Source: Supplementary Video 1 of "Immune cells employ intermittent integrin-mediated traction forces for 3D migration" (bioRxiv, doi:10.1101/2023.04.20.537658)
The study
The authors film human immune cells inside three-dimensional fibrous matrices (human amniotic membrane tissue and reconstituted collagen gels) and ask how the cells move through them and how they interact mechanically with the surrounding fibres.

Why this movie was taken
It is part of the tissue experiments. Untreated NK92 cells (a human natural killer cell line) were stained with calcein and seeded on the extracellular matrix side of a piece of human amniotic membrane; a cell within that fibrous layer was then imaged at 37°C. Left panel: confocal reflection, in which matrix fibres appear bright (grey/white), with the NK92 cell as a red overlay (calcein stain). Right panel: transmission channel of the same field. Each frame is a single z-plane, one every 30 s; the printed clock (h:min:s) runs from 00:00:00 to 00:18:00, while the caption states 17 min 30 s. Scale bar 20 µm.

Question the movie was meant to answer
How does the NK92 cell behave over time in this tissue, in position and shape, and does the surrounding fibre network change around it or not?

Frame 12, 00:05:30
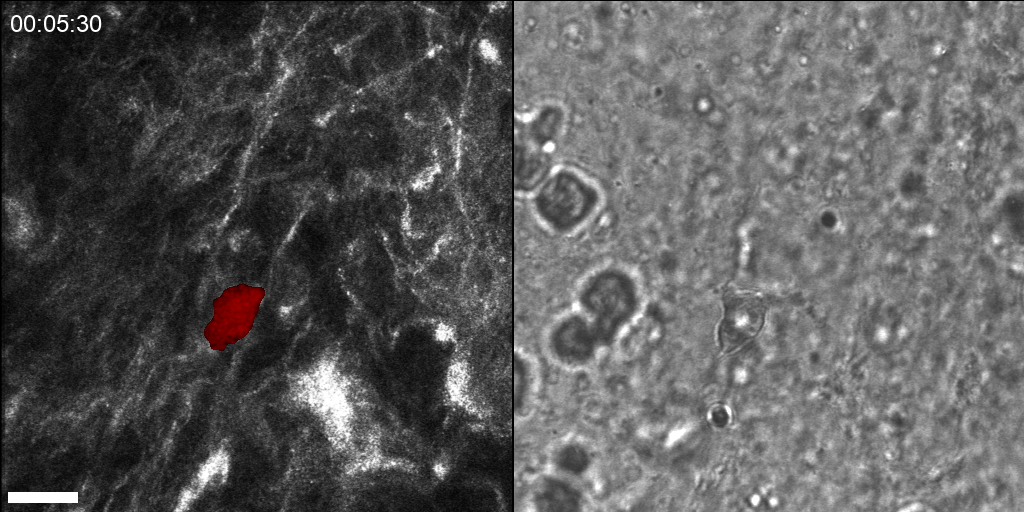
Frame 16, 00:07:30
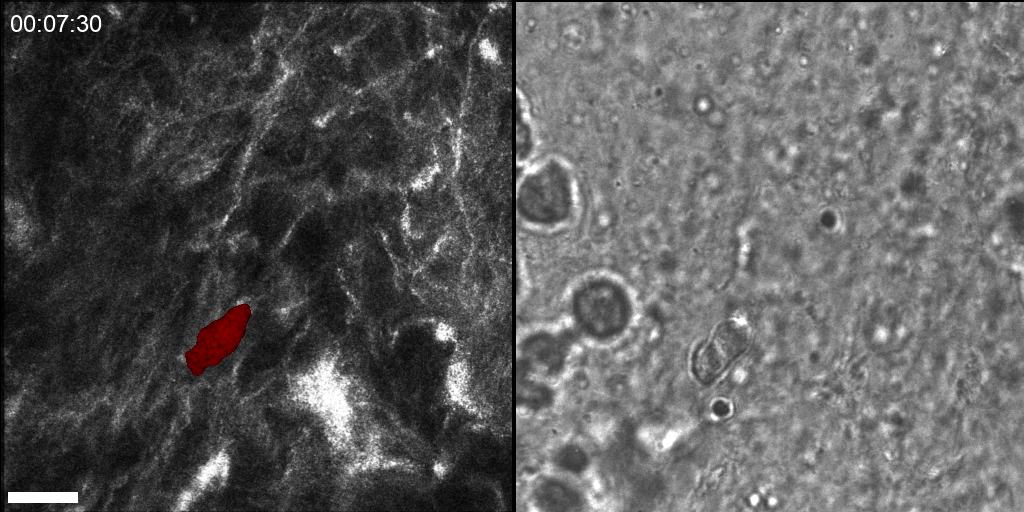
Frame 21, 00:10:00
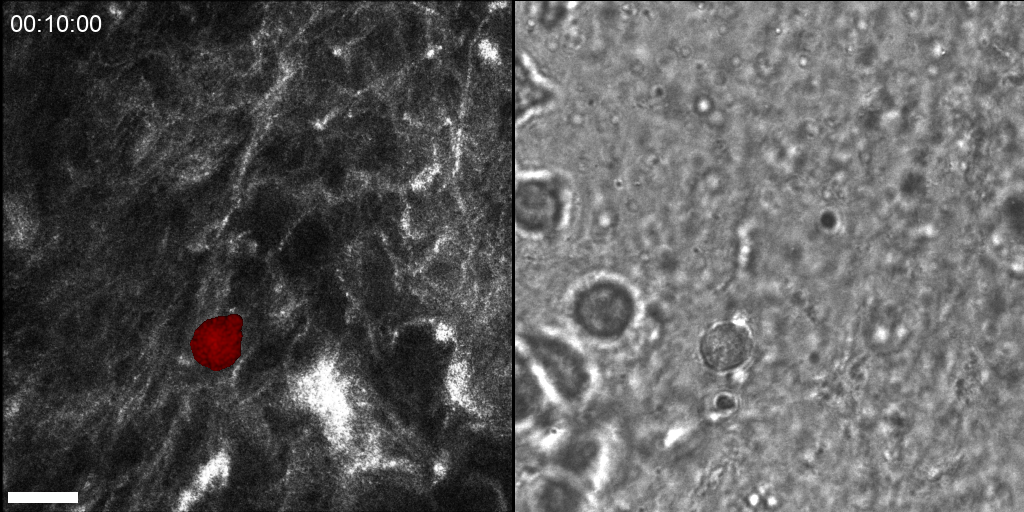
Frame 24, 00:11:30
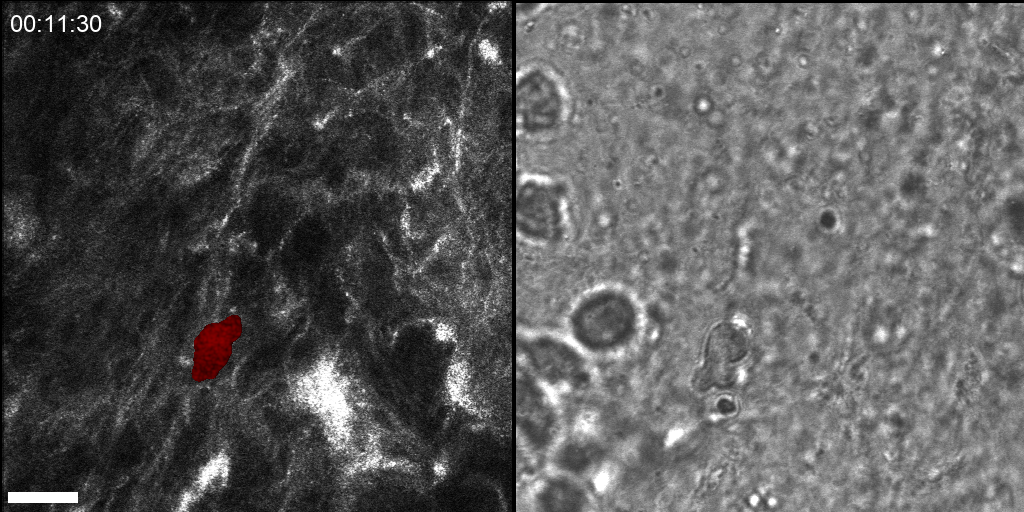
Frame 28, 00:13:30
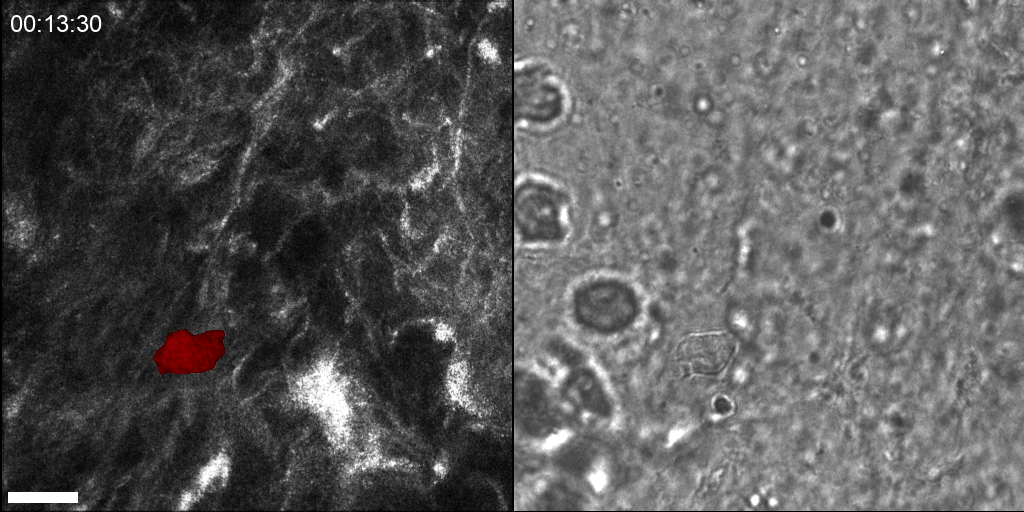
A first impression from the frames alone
The cell holds the matrix under displacement while nearly round. The cell draws in to an almost circular outline at 9:30–10:30, with no long protrusion visible, yet the fibres do not spring back. They recoil only after 15:00, once the tail comes free. A round lymphocyte is normally read as idle or detached. Here it may keep its load through short or out-of-plane contacts. The network could also have set temporarily, or a tight pore could act as a mechanical lock. Late recoil favours stored elastic load over full setting. If general, cell shape would be a poor proxy for force.

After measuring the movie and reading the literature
Fibre stays pulled while killer cell rounds up
In one of one cell that rounded during a pulling phase, a natural killer cell drew in to a nearly round shape for about a minute and a half while the fibre behind it stayed dragged about 5 micrometres towards it, springing most of the way back only when the cell left; what holds the fibre was not tested.

What cannot be tested comes first: this is one cell in one plane, with no drug, ablation or adhesion marker, so cause and force are open.

What is seen is simple. Between 9:30 and 11:00 (frames 20-23) an NK92 cell in amniotic tissue draws in to an axis ratio of 1.2-1.4, and transmission shows a round body as well. A fibre behind it had been dragged about 5 um toward it by 8:30. If rounding meant letting go, it should spring back. It stays at 5.1-5.7 um, and the plateau is kept with the first, middle or last frame as reference. After 15:00, as the cell leaves, about 69% of the displacement recovers. The fibre's bending is visible by eye.

The wider reading needs trimming. A dark particle ahead moves toward the cell and peaks at the roundest frame (4.3 um), but the granule between it and the cell and the streak beside it do not move, so it may be loose or at another depth. Front fibres show little median displacement. The granule beside the rear tip does not follow the fibre, and that tip is no more fixed than the upper-left edge or the centroid (about 1 um rms each); the lower side retracts by more. Wide-field displacement near the round cell equals the far field, and the larger wide-field signal comes at 14:00-15:00. A short calcein corner lies beyond the round body on the rear side, so the cell is not perfectly round, one of the first reader's own refuting conditions in mild form. A stalled cell keeping a short or hidden rear contact is the best reading; a body hooked in a pore is a serious rival.

It repeats in 0 of 4 other movies. In SV3 a round cell shows no consistent pull; SV2 never rounds; pulling cells in SV4 and SV5 are elongated or irregular.

The source paper plots this movie in Fig. 1f-i, matched by outline and path. Its curve has a local deformation peak and the speed minimum in this phase, labelled mesenchymal; roundness is not mentioned in the passages read. From cancer cells it is known that rounder cells can be highly contractile (PMC3316584) and that rounded cells deform collagen (PMC4909212). What is left is a single time-resolved example in an NK92 cell, largely covered by the paper's own account of traction during stalls at pores.

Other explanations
1. Mechanical lock: the body or nucleus hooked in a pore keeps the fibre displaced without active adhesion (about 25%). For: stall, release on exit, the upper side of the body stationary. Against: the fibre was drawn in progressively from 4:30 to 8:30 as the cell moved down, which needs coupling, but the later hold does not. Not excluded.
2. Temporary set or slow recovery, cell not loading while round (about 8%). For: about 31% residual. Against: flat for about 7 min, then recoil over about 3 min as the cell leaves.
3. Hidden arms above or below the plane: a form of the best explanation; untestable in one plane.
4. Drift, focus or tracking artefact for the rear fibre (about 4%). Against: quiet regions and three references; fibre bending visible by eye. For the front particle a loose-particle explanation is live.
5. Neighbouring cells or tissue cells pull (about 3%): timing follows the tracked cell, but not excluded.

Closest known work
Nearest, opened in part: PMC3316584. The rounder, non-invasive A-431 carcinoma line was the most contractile in 3D collagen. Same: rounder does not mean low force. Differs: tumour line averages, no time course.
PMC4909212 (opened in part): rounded MDA-MB-231 cells deform collagen in reflection traction microscopy, less than elongated ones. Same: round and loaded, same imaging. Differs: static, cancer.
PMC12994749 (opened in part): T cells proposed to combine blebs and adhesion forces. Differs: mostly model; no such event in the passages read.
PMC4651903 (abstract only): rounded amoeboid melanoma cells are highly contractile. Differs: cancer; matrix displacement not checked.
Left as new: one time-resolved event in one NK92 cell in tissue. Searches found nothing closer, open PubMed Central only.

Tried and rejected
Claim of a specially anchored rear tip: dropped, since the upper-left edge and centroid are equally still. Claim of proven bipolar tissue traction: dropped, since the granule and streak next to the front particle do not move. Wide-field percentiles: not specific, near equals far when round. First fibre tracks hit the search edge or a wrong match; redone with a wider window. SV3 as a second case: disappeared with a frame-7 reference. Far-particle null: failed to segment.

